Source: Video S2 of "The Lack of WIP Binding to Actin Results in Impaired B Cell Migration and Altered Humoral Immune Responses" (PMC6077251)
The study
WIP (WASp-interacting protein) binds both WASp and actin. The authors use mice whose WIP lacks its actin binding domain (WIPΔABD) to ask what WIP binding to actin does in B cell signalling, actin organisation, movement and antibody responses.

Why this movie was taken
It looks at naive B cells in a lymph node without immunization or added chemokine. Purified B cells were dye-labelled, mixed and injected into a wild-type recipient mouse; 24 h later a popliteal lymph node was explanted and imaged by two-photon microscopy. Magenta: wild-type B cells (label WT, dye CTV). Cyan: WIPΔABD B cells (label dABD, dye CFSE). The dyes mark whole cells, not actin; unlabelled host cells and tissue are not shown. Single panel, part of one lymph node. The printed clock runs from 00:00:00 to 00:37:45 (read as h:min:s), 60 frames, so about 38 s apart. Scale bar 20 µm.

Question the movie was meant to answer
How do wild-type and WIPΔABD B cells move within the same lymph node, and is their movement alike or different?

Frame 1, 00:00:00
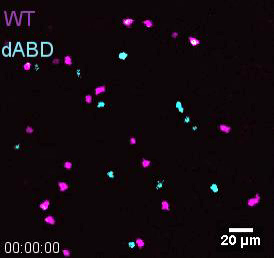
These are naive B cells that have homed to a popliteal lymph node, where they normally patrol the follicles for antigen. In other work, such cells crawl in an amoeboid way along stromal networks, guided largely by CXCL13 acting on CXCR5. Actin polymerisation pushes the front forward and myosin contraction brings up the rear. WIP binds and stabilises WASp, which activates Arp2/3 to build branched actin, and WIP also binds actin itself. The mutant cells lack that actin-binding domain, so the experiment asks whether crawling in tissue needs this link. Sharing one node exposes both genotypes to broadly the same chemokines and scaffold, making the wild-type cells an internal control.

About 20 wild-type and a dozen WIPΔABD cells are scattered and intermingled, so the mutants can reach and persist in this node 24 h after transfer. Most bodies are roughly 6–10 µm across, as expected for small resting lymphocytes. Some wild-type cells are elongated, and one near the right edge extends a projection, suggesting polarisation, while the brighter mutants look mostly compact. Several mutants appear faint and speckled, probably from weak dye signal or depth, so their shape is not safe evidence of a defect. Motility cannot be judged from one time point.

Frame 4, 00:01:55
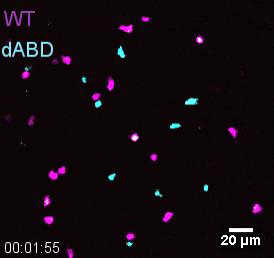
Cells of both genotypes are crawling, so WIPΔABD B cells can move through this node without the WIP–actin link. Over about two minutes, the more mobile wild-type cells shift roughly 7–12 µm (about 4–6 µm/min), while others barely move. Two mutants right of centre start close together, then travel about 11 µm in different directions, within the wild-type range. Other mutants cover 8 µm or less. Neighbours take different paths, which argues against tissue drift and suggests individual exploration.

The two fastest mutants elongate to about 10 µm, weakening the earlier impression that mutants are compact. Actin at the front, through residual WIP–WASp function or other actin nucleators, together with myosin contraction is probably enough. The wild-type cell near the right edge loses its projection as its body moves away from it at an angle, so this was probably a trailing tail or an abandoned protrusion. One fast mutant brightens while others fade, supporting depth as a cause of faintness. This interval is too short to compare average speeds.

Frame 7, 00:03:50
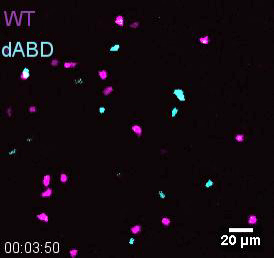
Both genotypes keep crawling and turning, but high speed among the tracked mutants is still concentrated in a few cells. The two fast WIPΔABD cells each cover another 11 µm or so (nearly 6 µm/min), now on converging paths. The lower one swings its long axis through about 90° and moves along it. The upper one bends, extending a projection toward its later path, and its body follows. They can therefore repolarise within about 40–80 s, probably by starting a new actin-driven front, though actin itself is not seen.

Most other trackable mutants move only 3–6 µm, while many wild-type cells move 7–11 µm, though a few wild-type cells stay under 3 µm. This hints at a slower mutant majority, but the sample is small and some mutants are too faint to follow well.

A wild-type cell separates from its mutant neighbour, and a wild-type and a mutant cell now overlap near the left edge; this could be contact or stacking in depth. Cells of both genotypes fade, probably by leaving the imaged volume, so displacement in the plane underestimates true migration.

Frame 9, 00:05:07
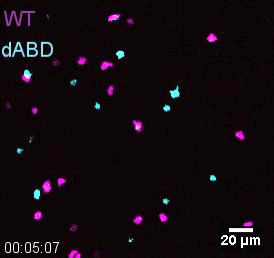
WIPΔABD cells are now crawling about as fast as wild-type cells, which weakens my earlier hint of a slower mutant majority. Over 77 s, most trackable mutants move 5–7 µm (about 4–5.5 µm/min), including several slow before. Wild-type cells range from about 1 to 10 µm, with many covering only 2–5 µm. Individual cells of both genotypes probably alternate between slow and fast phases, so short intervals mislead.

The mutant near the top shows steering: it elongates, its leading end dips, then its body turns almost 90° within 38 s and rounds up. A wild-type neighbour likewise elongates along its path, then extends a projection sideways. Repeated extension and rounding fits amoeboid crawling. The upper of the two fast mutants slows and sends out a thin process, pointing away from its latest movement, so probably a tail or side protrusion; the pair no longer converges.

The overlapping wild-type and mutant cells stay together, barely moving, but contact remains unproven. At lower left, two wild-type cells crawl into each other until they overlap as one body, while another mutant appears and brightens beside them, probably entering from another depth.

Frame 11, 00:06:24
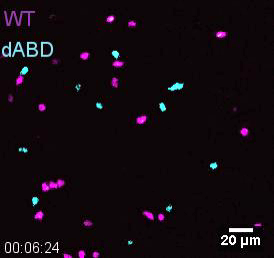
The WIPΔABD cells can convert a thin process into a working front, so I was probably wrong to call the upper fast mutant's process a tail or side protrusion. Within 38 s it widens into a broad lobe and the cell stretches to 12–14 µm. By the end most of the body lies in that lobe, trailing a narrow tail. The cell centre advances about 5 µm, then nearly stops as the cell swings sideways. This suggests front extension and rear retraction still work without the WIP–actin link.

Speeds overlap: the mutant nearer the lower right covers about 10 µm (8 µm/min), while others manage 1.5–7 µm. Wild-type cells span about 1–12 µm, though several cover 7–9 µm.

The overlapping mixed pair separates, arguing against a stable conjugate. At lower left, one wild-type body resolves into two beside a third cell. Two separate cells had merged into that body a minute or two earlier, so these are overlapping neighbours parting, not a dividing cell.

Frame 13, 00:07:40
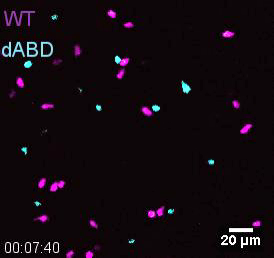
Both genotypes keep moving in stop-and-go fashion, and this interval shows how abruptly a WIPΔABD cell can switch. The upper fast mutant gathers its stretched body forward, its centre advancing about 8 µm in 38 s, then stays almost in place and reshapes from rounded to wedge-like with a pointed end. Loss of a single dominant front, followed by competing protrusions, could explain this, but actin is not visible. The lower fast mutant does the reverse: it extends a tapered process with little net movement, then its body shifts about 5 µm toward that side.

Wild-type cells show similar polarity, several elongating to 10–12 µm and one at lower left trailing a thin tail. They move roughly 2–9 µm. Several mutants, mostly the fainter ones, manage only 1–3 µm, so a slower mutant subset remains possible, though depth limits tracking.

The upper-centre mutant meets a wild-type neighbour and the two remain apposed, perhaps a passing encounter or overlap in depth.

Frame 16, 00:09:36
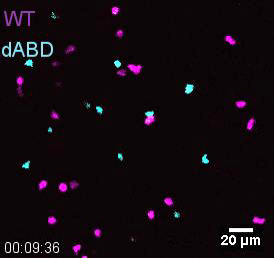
The interval supports overlapping crawling ranges: WIPΔABD cells cover about 1–14 µm in just under two minutes, wild-type cells about 1–11 µm. Speed does not belong to one mutant pair. A faint mutant left of centre travels about 14 µm (7 µm/min) while staying dim, and one near the left edge covers 12 µm in uneven steps. This weakens my suggestion that fainter mutants are a slower subset. Meanwhile, the upper fast mutant reshapes but advances only about 3 µm.

The mutant nearer the lower right, fast at 06:24, narrows and extends a thin process; within 38 s its body has shifted about 4 µm that way and widened, then almost stops. The process was probably a front the body flowed into, again without the WIP–actin link. The tailed wild-type cell draws in its tail and moves on.

The upper-centre mixed pair parts, favouring a passing encounter. Another mixed pair comes together at the centre, where the lower of the original two fast mutants overlaps a wild-type cell, though this may be overlap in depth. One mutant appears and another disappears, probably by crossing the imaged depth.

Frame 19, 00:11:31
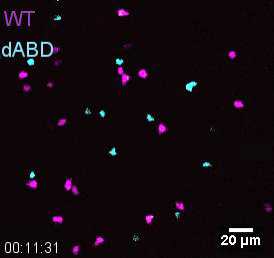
WIPΔABD cells change shape as readily as before but now cover less ground than their wild-type neighbours. Most trackable mutants shift only about 1–5 µm in two minutes, and just two cover roughly 7–10 µm. Wild-type cells range from about 1 to 13 µm, with several at 8–12 µm. That revives the possibility of a modest speed difference, though stop-and-go crawling could still produce it by chance.

The upper fast mutant shows shape and travel uncoupling: it rounds up, then pushes out a broad lobe, yet its centre moves less than 3 µm. It can still build a protrusion, but the body has not followed, perhaps through weak adhesion or traction, or simply a pause.

The central mixed pair parts because the wild-type cell leaves, travelling about 12 µm. The mutant, formerly the lower fast cell, moves only 3–4 µm, so it too can slow, and the encounter was again brief. One large wild-type body stretches to about 16 µm and resolves into two normal-sized cells; two cells approached and overlapped there before 09:36, so these are neighbours separating. At lower left, a mutant and a wild-type cell crawl toward each other and end side by side.

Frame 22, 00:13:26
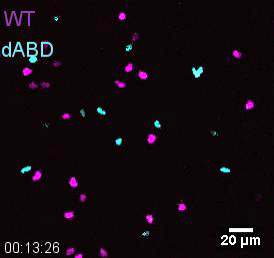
WIPΔABD cells again match or exceed their wild-type neighbours, so the speed difference I raised last time was probably chance pausing. The mutant nearer the lower right stretches along its path and covers about 16 µm (8 µm/min), the upper-centre mutant about 14 µm and several others 7–10 µm, while some move under 3 µm. Wild-type cells span almost no movement to about 12 µm.

The upper fast mutant advances about 13 µm over the interval, initially in the direction of its last lobe, so its stall was a pause rather than lasting loss of traction. It ends with two lobes facing roughly along its travel, probably competing fronts or a front split around an unseen obstacle. A wild-type cell near the centre first extends a tapered tip, then its body travels that way, showing the same front-first crawling.

This wild-type cell passes close to a mutant and draws away. At lower left another mixed pair overlaps briefly before separating, again favouring transient encounters.

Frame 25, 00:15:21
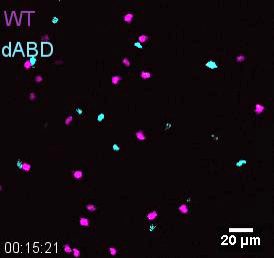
Both genotypes still crawl at similar speeds, with WIPΔABD cells covering about 1–14 µm and wild-type cells about 2–14 µm in two minutes. The upper fast mutant resolves its two-lobed state: within 38 s one lobe dominates, and the cell advances about 13 µm in that general direction. This favours competing fronts with one winner, so selecting a front does not require the WIP–actin link, although an unseen obstacle could also have split the cell. The mutant nearer the lower right covers about 14 µm in three steps, rounding up and then stretching again.

Wild-type cells also make protrusions that do not become fronts. One upper-centre cell extends a thin process, then withdraws it with little net movement, so uncoupling of shape from travel is not mutant-specific.

The central mixed pair crawls apart. The upper-centre pair stays apposed while shifting the same way, and at lower left a wild-type cell closes on a retreating mutant. A shared path or chance could explain both. Two faint wild-type cells merge in projection, then separate.

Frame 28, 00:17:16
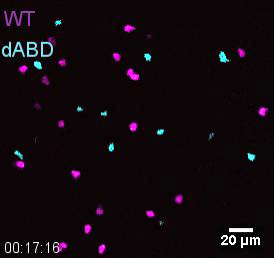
Both genotypes keep exploring at overlapping speeds: over this interval WIPΔABD cells cover about 2–13 µm and wild-type cells about 2–15 µm. The upper-centre mixed pair parts because the mutant leaves, covering about 7 µm in one 38 s step between slower ones, while its wild-type neighbour fades, probably leaving the imaged depth. Their earlier joint movement was therefore not lasting attachment. The upper-left mixed pair also separates, while the lower-left pair stays close and shifts roughly together.

The upper fast mutant advances about 12 µm, becoming two-lobed again before its long axis turns nearly perpendicular. It ends with a thin process pointing to one side of its path, either a failed protrusion or a new front. The mutant nearer the lower right rounds up yet still covers about 10 µm.

Two wild-type cells crawl toward each other and meet, so close encounters also occur within a genotype. The lower of the original two fast mutants, dim and speckled in the centre at first, becomes compact and bright, further supporting depth as a cause of faintness.

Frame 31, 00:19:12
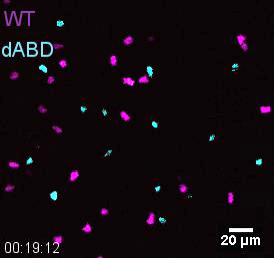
A WIPΔABD cell again turns a thin process into a front. The upper fast mutant swings sharply toward the side process it had just extended and advances more than 7 µm that way in 38 s, so turning by building a new front still works without the WIP–actin link. It travels roughly 12–13 µm in all, then slows while projecting lobes in different directions, and finally shrinks to faint patches, probably because it is crawling out of the imaged depth. Its apparent slowdown may therefore be partly vertical movement. Conversely, a mutant at lower left appears as a speck and becomes large and bright, presumably entering from another depth.

Both genotypes keep patrolling at overlapping speeds, with WIPΔABD cells covering about 1–12 µm and wild-type cells about 1–11 µm. The two wild-type cells that met near the upper centre overlap and then part; one crawls away and ends beside a mutant that has moved about 12 µm toward it. The lower-left mixed pair separates as both partners leave in opposite directions, so their earlier joint movement was not stable attachment. These brief encounters, within and between genotypes, fit independent exploration of a shared tissue scaffold.

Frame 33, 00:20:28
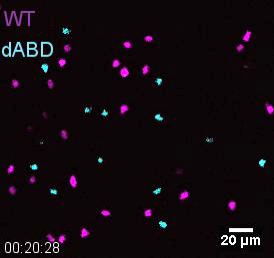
Both genotypes keep exploring independently. Within 77 s, WIPΔABD cells cover from almost nothing to about 11 µm and wild-type cells about 1–8 µm. The fastest mutant, at upper centre, crawls steadily away from its wild-type neighbour, which moves off in a different direction, so that mixed meeting was brief. Two neighbouring mutants left of centre reshape but shift only about 0–4 µm, probably because they are pausing.

Wild-type cells also meet and part. A lumpy cell at upper centre rounds up while moving about 8 µm toward another, and two overlapping cells at upper right draw apart. A wild-type cell at lower centre stretches into a narrow body, then gathers into a compact one about 5 µm ahead, consistent with front extension followed by rear contraction.

Cells of both genotypes probably cross the imaged depth: the upper-right mutant disappears and the recently bright lower-left mutant shrinks, while two faint wild-type cells brighten. In-plane speeds therefore remain underestimates.

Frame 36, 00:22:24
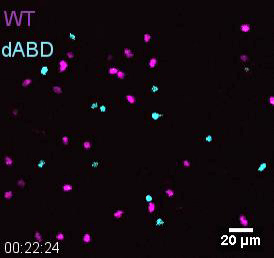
Both genotypes keep patrolling, but wild-type cells travel farther over these two minutes: most cover about 5–10 µm and the fastest about 15 µm, whereas WIPΔABD cells cover about 1–9 µm, many of them 3–7 µm. This again hints at a modest deficit, though earlier reversals mean chance pausing remains possible.

Wild-type cells steer as sharply as the mutants did. One at upper centre stretches sideways, then within 38 s swings its axis and moves about 5 µm nearly perpendicular, probably by establishing a new front. A slow mutant right of centre rounds up and ends with a thin process pointing away from its small earlier shift; this could be a tail or a new protrusion.

The two mutants left of centre resume moving and draw close. Two wild-type cells overlap and then lie side by side, while a mixed pair at lower centre meets after the mutant travels about 9 µm. A faint mutant signal returns at upper right, consistent with a cell re-entering the imaged depth.

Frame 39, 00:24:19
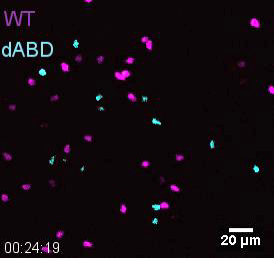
The two genotypes again cover similar ground: most WIPΔABD cells crawl about 4–11 µm and most wild-type cells about 3–9 µm in two minutes, although the fastest wild-type cells reach 13–15 µm. My last hint of a mutant deficit was therefore probably another run of chance pausing.

The slow mutant right of centre withdraws its process within 38 s while its body shifts about 2–3 µm in a different direction. The process was thus a tail or failed protrusion rather than a working front. The cell then extends a new lobe and stretches, so it still remodels its shape while moving little.

At lower centre, a wild-type cell crawls about 11 µm and its mutant neighbour moves in behind it, covering nearly 10 µm. Contact or a shared path could explain this. Two wild-type cells at upper centre part slightly and then overlap again, while a third crawls steadily about 15 µm to meet another.

One wild-type cell appears faintly near the centre and brightens, probably entering from another depth.

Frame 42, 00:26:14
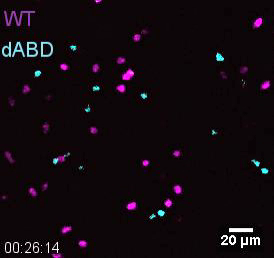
Both genotypes are still crawling at similar speeds: over these two minutes trackable WIPΔABD cells cover about 1.5–12 µm and wild-type cells about 1–11 µm. One mutant returns at upper right as a faint speck, then brightens while travelling about 12 µm in 77 s (roughly 9 µm/min), consistent with a cell moving up or down into the imaged depth and crawling fast. The slow mutant right of centre does the opposite: it rounds up, shrinks and vanishes, probably leaving that depth.

The two mutants left of centre part, moving 8 and 11 µm in different directions. The lower-centre mutant stops following its wild-type neighbour and overlaps another mutant before those two also separate, so the following was brief. Near the right edge, one mutant body puts out a thin process and then resolves into two bodies, more likely overlapping cells parting than division.

Wild-type cells also stretch to about 10 µm and round up as they advance. One moves in beside a mutant at left, while two at upper centre remain overlapped.

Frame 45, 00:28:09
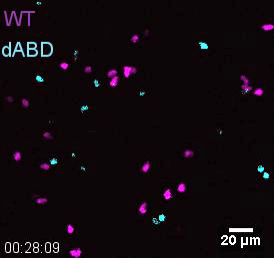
WIPΔABD cells again cover less ground than most wild-type neighbours, although one shows that fast crawling is still possible without the WIP–actin link. The upper-right mutant travels about 16 µm (over 8 µm/min), while most other trackable mutants reshape but shift only 1–7 µm. Many wild-type cells cover 7–12 µm, though several stay below 4 µm. Similar gaps have come and gone, yet steps averaged over the first 25 minutes give about 4.2 µm/min for wild-type and 4.1 for WIPΔABD cells. Recurring pauses therefore explain these gaps better than a steady deficit.

At left, a wild-type cell crosses a nearly stationary mutant. The two signals overlap for about 40–80 s, then the wild-type cell emerges on the other side, about 15 µm from its start. It probably squeezed past above or below, without forming a lasting contact.

Several wild-type cells also converge, including a pair at upper centre and two near the right edge. One of the latter, initially faint, appears to travel about 20 µm. Shared scaffold paths or chance could bring them together.

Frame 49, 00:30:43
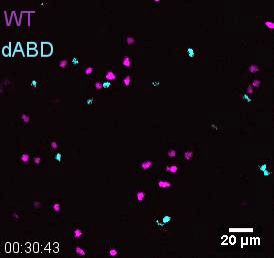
Both genotypes crawl at largely overlapping speeds, so this interval adds little support for a modest mutant deficit. Over about two and a half minutes, WIPΔABD cells cover roughly 2–14 µm and wild-type cells about 1–17 µm; several wild-type cells almost stall while still reshaping. The upper-right mutant slows to about 12 µm, suggesting that its earlier burst was a fast phase.

Three wild-type cells at lower centre travel roughly 9–17 µm in a similar direction. The fastest ends with a thin process to one side, in the direction its path is bending, so probably a new front rather than a tail. A wild-type neighbour and two mutants nearby barely advance, which argues against tissue drift. A shared path or local cue could align the three cells, but chance is possible.

At upper centre, the wild-type cluster disperses. One cell crosses a mutant moving the opposite way: they overlap, then separate to opposite sides within about 38 s, another sign of passing rather than stable contact. Two faint mutants at lower left vanish, probably by leaving the imaged depth.

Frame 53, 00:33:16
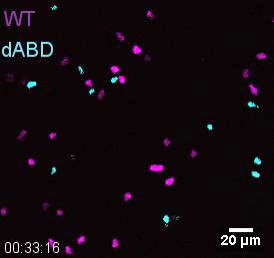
Both genotypes keep patrolling at much the same pace: over two and a half minutes, trackable WIPΔABD cells cover from almost nothing to about 12 µm and wild-type cells about 2–14 µm, with about 8 µm typical of both. This further weakens the case for a mutant deficit.

The wild-type cell at lower centre uses its side process as a new front: its body moves more than 5 µm toward it within 38 s, completing the turn. That cell then meets a neighbour approaching from the opposite side, and the two end overlapped. The aligned movement there did not persist.

At upper centre, a wild-type cell extends a thin process away from a mutant, then rounds up against it after the mutant, long nearly stationary, shifts about 5 µm toward it. Contact remains unproven. The two mutants near the right edge separate. The fast upper-right mutant slows and disappears, probably leaving the imaged depth, while another mutant brightens with little lateral movement.

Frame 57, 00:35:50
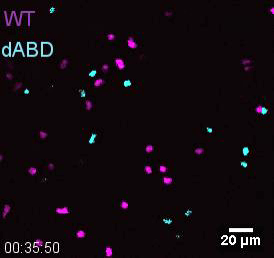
Both genotypes keep patrolling at overlapping speeds, though the fastest cells are wild-type: over two and a half minutes WIPΔABD cells cover about 2–13 µm and most wild-type cells about 2–17 µm. One wild-type cell at left travels about 26 µm (10 µm/min) to the edge of the field. The fastest mutant earlier covered about 21 µm in the same time (25:36–28:09), as much as any other wild-type cell so far, so one outlier does not show that mutants lack top speed.

The upper-centre mixed pair was probably another passing encounter. The wild-type cell is mostly obscured by the mutant, then emerges dimmer on the opposite side as the mutant moves away. The overlapped wild-type pair at lower centre also separates.

Near the right edge, a wild-type cell approaches a mutant and they shift together, staying close for about two minutes. Contact or a shared path could explain this. Two mutants nearby travel about 12–13 µm in parallel, perhaps along one route.

Another mutant appears left of centre, probably from another depth, and stretches to about 10 µm within 38 s, so WIPΔABD cells still polarise.

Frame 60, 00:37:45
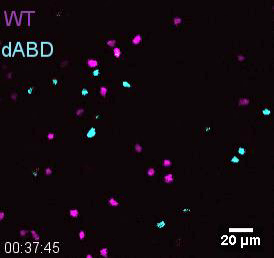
Wild-type B cells cover more ground in this last interval: many travel 5–10 µm in two minutes and the fastest about 14 µm, whereas most trackable WIPΔABD cells shift 2–6 µm and the fastest roughly 8–9 µm. The mutants still remodel, though. The stretched cell left of centre gathers into a broad body and lengthens again while advancing only about 5 µm.

The mixed pair near the right edge parts because the wild-type cell stretches away and then moves off, while the mutant advances about 2 µm, favouring a passing encounter. The parallel mutants also fall out of step as one covers 8 µm and the other under 4. At upper centre, the dim wild-type cell brightens and crawls on about 11 µm, passing close to a different mutant and probably also changing depth.

Across the movie, WIPΔABD cells polarise, turn and sometimes crawl fast, so the WIP–actin link is not essential for interstitial movement. Averaged over whole tracks, wild-type cells crawl at about 4.3 µm/min and WIPΔABD cells at about 4.0, and the brightest cells of the two genotypes are equal (4.2 and 4.3). A large deficit is therefore unlikely here; a small one would need more nodes and three-dimensional tracking.

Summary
Naive B cells patrol the lymph node by amoeboid crawling: in other work, CXCR5 signals through DOCK2 and Rac to drive actin assembly (PMC9627044). Here, wild-type and WIPΔABD cells were intermingled at 00:00 and both still patrolling at 37:45. Both alternated fast and slow phases, usually covering about 1–12 µm in two minutes. WIPΔABD cells repolarised within 40–80 s (03:50), turned thin processes into fronts (06:24, 09:36, 19:12) and reached 8 µm/min or more (13:26, 28:09). Wild-type cells steered in the same way (13:26, 33:16). Neighbours moved differently, so tissue drift does not explain this. Cells of both genotypes faded or appeared, probably by crossing the imaged depth. Encounters within and between genotypes mostly ended within minutes (09:36, 19:12, 28:09). The mutants probably crawl using Rac-driven actin assembly or residual WIP–WASp function, since the WASp-binding end of WIP is separate from its actin-binding end (PMC3397550); the whole-cell dyes cannot show this.

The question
The movement is largely alike. Averaged over whole tracks, wild-type cells crawl at about 4.3 µm/min and WIPΔABD cells at 4.0; resampling the tracks puts the ratio between 0.80 and 1.07. The brightest cells are equal (4.2 and 4.3), and displacement spreads with time at the same rate in both. WIP binding to actin is therefore not essential for naive B cell crawling here, and a large deficit is unlikely. The mutant lags at 11:31, 22:24, 28:09 and 37:45 were offset by other intervals (13:26), and one wild-type cell accounts for the longest run (26 µm, 35:50). A small deficit is not excluded: this is one node, seen in projection, with unswapped dyes and dimmer, more speckled mutants. Several mice, swapped dyes and 3D tracking would settle it.

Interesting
First, thin processes had two fates in both genotypes. Some became fronts (mutants 06:24, 19:12; wild type 33:16), others were withdrawn (wild type 15:21; mutant 24:19), and a two-lobed mutant chose one lobe within 38 s (15:21). In other work, actin protrusions of crawling lymphocytes form and collapse rapidly, and the brightest actin poorly predicts the next step (PMC6581778). Choosing a front may not need the WIP–actin link. Moderate confidence in the events, low in the cause; test with Lifeact and process lifetimes in both genotypes.

Second, mutants turned slightly more per 38 s step (about 62° against 54°). WIP regulates migration persistence in other cells (PMC3737202), so the link might help B cells hold a course. The gap shrinks to within error in brighter cells (59° against 54°), so dim, speckled signal could explain it. Low confidence; test with swapped dyes and faster 3D imaging.

Third, wild-type cells here were slow: 4.3 µm/min, against 7.9 in living mice, where DOCK2-deficient cells made 4.0 (PMC9627044). Explanting, projection or 38 s sampling could lower the value. If the cells really were slow, a defect that appears only at high speed could be hidden. Low confidence; test by intravital imaging of both genotypes and with added CXCL13.

